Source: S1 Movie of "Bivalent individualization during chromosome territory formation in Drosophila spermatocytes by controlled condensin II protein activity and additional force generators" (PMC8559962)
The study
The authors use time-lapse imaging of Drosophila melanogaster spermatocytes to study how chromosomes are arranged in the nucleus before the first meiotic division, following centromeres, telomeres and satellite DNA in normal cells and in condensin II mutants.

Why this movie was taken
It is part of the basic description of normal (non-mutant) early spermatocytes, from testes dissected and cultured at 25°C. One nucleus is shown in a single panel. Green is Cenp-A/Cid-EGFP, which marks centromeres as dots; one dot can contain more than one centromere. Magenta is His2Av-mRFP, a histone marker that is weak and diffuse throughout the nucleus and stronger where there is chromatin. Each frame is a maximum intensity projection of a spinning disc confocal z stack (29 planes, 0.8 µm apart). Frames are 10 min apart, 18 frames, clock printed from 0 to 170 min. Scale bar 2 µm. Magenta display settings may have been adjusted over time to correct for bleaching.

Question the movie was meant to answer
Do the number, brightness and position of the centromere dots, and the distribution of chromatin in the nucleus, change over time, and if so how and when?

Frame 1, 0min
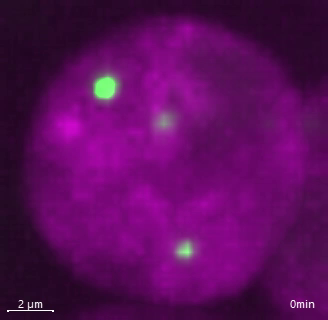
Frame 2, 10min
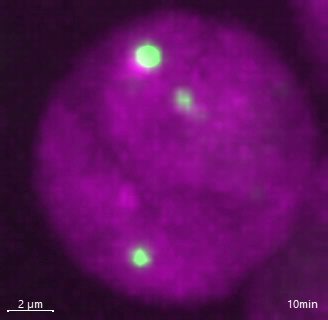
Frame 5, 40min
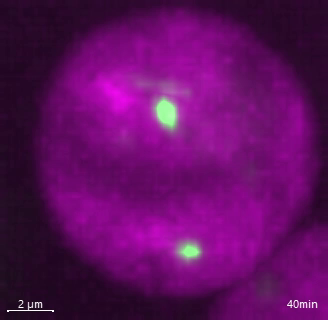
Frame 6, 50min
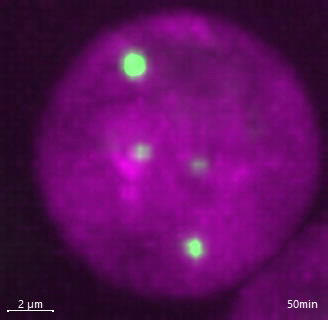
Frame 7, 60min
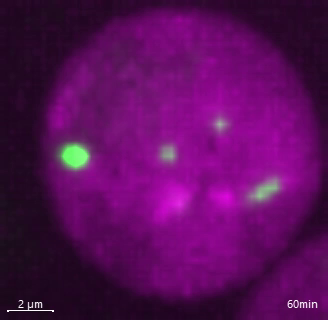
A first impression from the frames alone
Centromere groups come apart one at a time, each giving one pair that tends to stay in its own region. Seen: three Cid dots become four by 50 min (the faint group), five by 70 min (the moderate group, a two-lobed rod at 60 min) and six fully separate dots by 150 min (the brightest cluster). At the end the six lie as three pairs, two of them within richer His2Av masses and one in the thin-chromatin region. Established: homologs are paired in early spermatocytes and later occupy three territories. Inference: non-homologous bivalents may already be apart at 0 min, so the steps would be homologous centromeres letting go inside a forming territory, with each bivalent on its own clock. The centromeres would then unpair before territories are clear, not after.

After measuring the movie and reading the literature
Centromere clusters split stepwise as chromosome territories form
In one fly sperm-precursor nucleus three clusters of centromeres come apart one after another while the chromosomes sort into separate regions, as the source paper already describes and plots for this same cell.

Limits first. This is one cell, as a maximum projection without chromosome labels. I could not test which chromosomes the dots belong to; a rotation test of partner continuity failed its own control.

What is seen: early in male meiosis the centromeres sit in three clusters, and all three split in turn. The faint group is two-lobed at 10-30 min and apart at 50 min; the moderate group is a rod at 60 min and two dots at 70 min; the brightest is two-lobed at 100 min and widely separate at 150-170 min. The moderate group dims from about 80 units to 24-42 per daughter, as expected from splitting. The faint group is less clean: its daughters sum to no less than the parent, and at 40 min it is only a dim streak.

What needs correcting: two of three groups give similar-looking pairs. The brightest gives an unequal pair, about 150 and 65 units, both above any autosomal dot at that time, so it is not one pair of homologous centromeres. At 150 min the right-hand pair is merged, so six dots are not resolved then. By nearest-neighbour labels the faint pair drifts 4.3 um apart and approaches the bright cluster before settling, so 'own region' describes the end, not the middle. Chromatin unevenness rises gradually from about 40 min, before the first full separation, and at 80 min already matches the last frames once bright foci are clipped. The movie therefore does not show unpairing before territories.

The source paper reports this for the same cell. Fig 1A labels the clusters Aa, Ab and XY4, and Fig 1B plots their intensities and splitting times. The text gives the order, Aa into homologs, then Ab, then release from XY4, in 65% of 20 cells, with 20% and 15% deviating, and says territory formation typically parallels the first homolog split. S1 Fig shows 12 cells with variable intervals, the reader's 'own clock'. Fig 3D shows clusters failing to disperse in condensin II mutants, and S3 Fig uses the same cluster names.

None of three opened movies covers this stage with Cid. They show the end state, one satellite dot splitting in a control and stretching in a mutant.

Verdict: a real, ordinary, published behaviour. The homolog reading is right for the two autosomal groups on the paper's evidence and wrong for the brightest, which holds X, Y and 4. My projection-based links give the final autosomal pairs the opposite labels from Fig 1A; their 3D stacks outrank mine. Partner exchange is not excluded by this file but is unlikely (about 2%).

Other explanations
(a) The first two groups are mixed chr2/chr3 clusters and dots exchange partners before territories form. For: the 80-to-90 min link is ambiguous; 31% of 270 early nuclei have a single chr2/3 satellite dot. Against: 67% already have two, and the paper's back-tracking. About 4%.
(b) Later dots were present at 0 min but overlapped in projection. For: maximum projection, merging seen at 150 min, and the faint group is already two-lobed by 10 min. Against: the moderate group stays a compact dot for 6 frames before its rod and split. About 1% for the whole pattern; brief overlaps do occur.
(c) New Cid loading makes dots appear. For: the faint group's daughters sum to no less than the parent. Against: the moderate parent dims as daughters appear, and the paper reports about 1:1 partitioning. Below 1%.
(d) Sister-centromere separation. The paper never saw it as permanent before M I, only occasional transient breathing. Below 1%.

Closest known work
Nearest: PMC8559962 (opened), the source. Same cell, splits, order and homolog reading for the two autosomal groups; it differs from the reader in identifying the brightest group as X, Y and 4 and in saying territory formation parallels the first homolog split. Nothing is left as new. PMC9359577 (opened, passages): same markers, later cells; each autosomal territory has two homologous Cid dots 3-4 um apart at NEBD I; no timed sequence in the passages read. PMC10942038 (opened, passages): review of pairing and territories, no splitting sequence in the passages read. PMC2562520 (opened, passages): condensin II needed for territories, fixed cells. Vazquez et al. (ref 10) not opened; the source says its data disprove the obligate four-dot stage claimed there.

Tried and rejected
Rigid 3D rotation fits over dot relabellings, to test partner continuity: at 80-90 min same-pair links fitted best (0.52 versus 0.78-0.79 um), but at 12->13, where the peripheral pair is obvious by eye, wrong links won (0.20 versus 0.47 um), and mixed links tied with same-pair links at 8->9 (0.25 versus 0.24) and 11->12 (0.31 versus 0.30). Not used. Identifying pairs by brightness: 28 +/- 8 versus 38 +/- 13, overlapping and label-dependent. My earlier statement that both autosomal splits precede the clear partition, based on unclipped His2Av CV: withdrawn, because with foci clipped the value at 80 min (0.159) already matches 160-170 min (0.154-0.155). Automatic peak finding split saturated dots, so counts use seeded fits checked by eye.

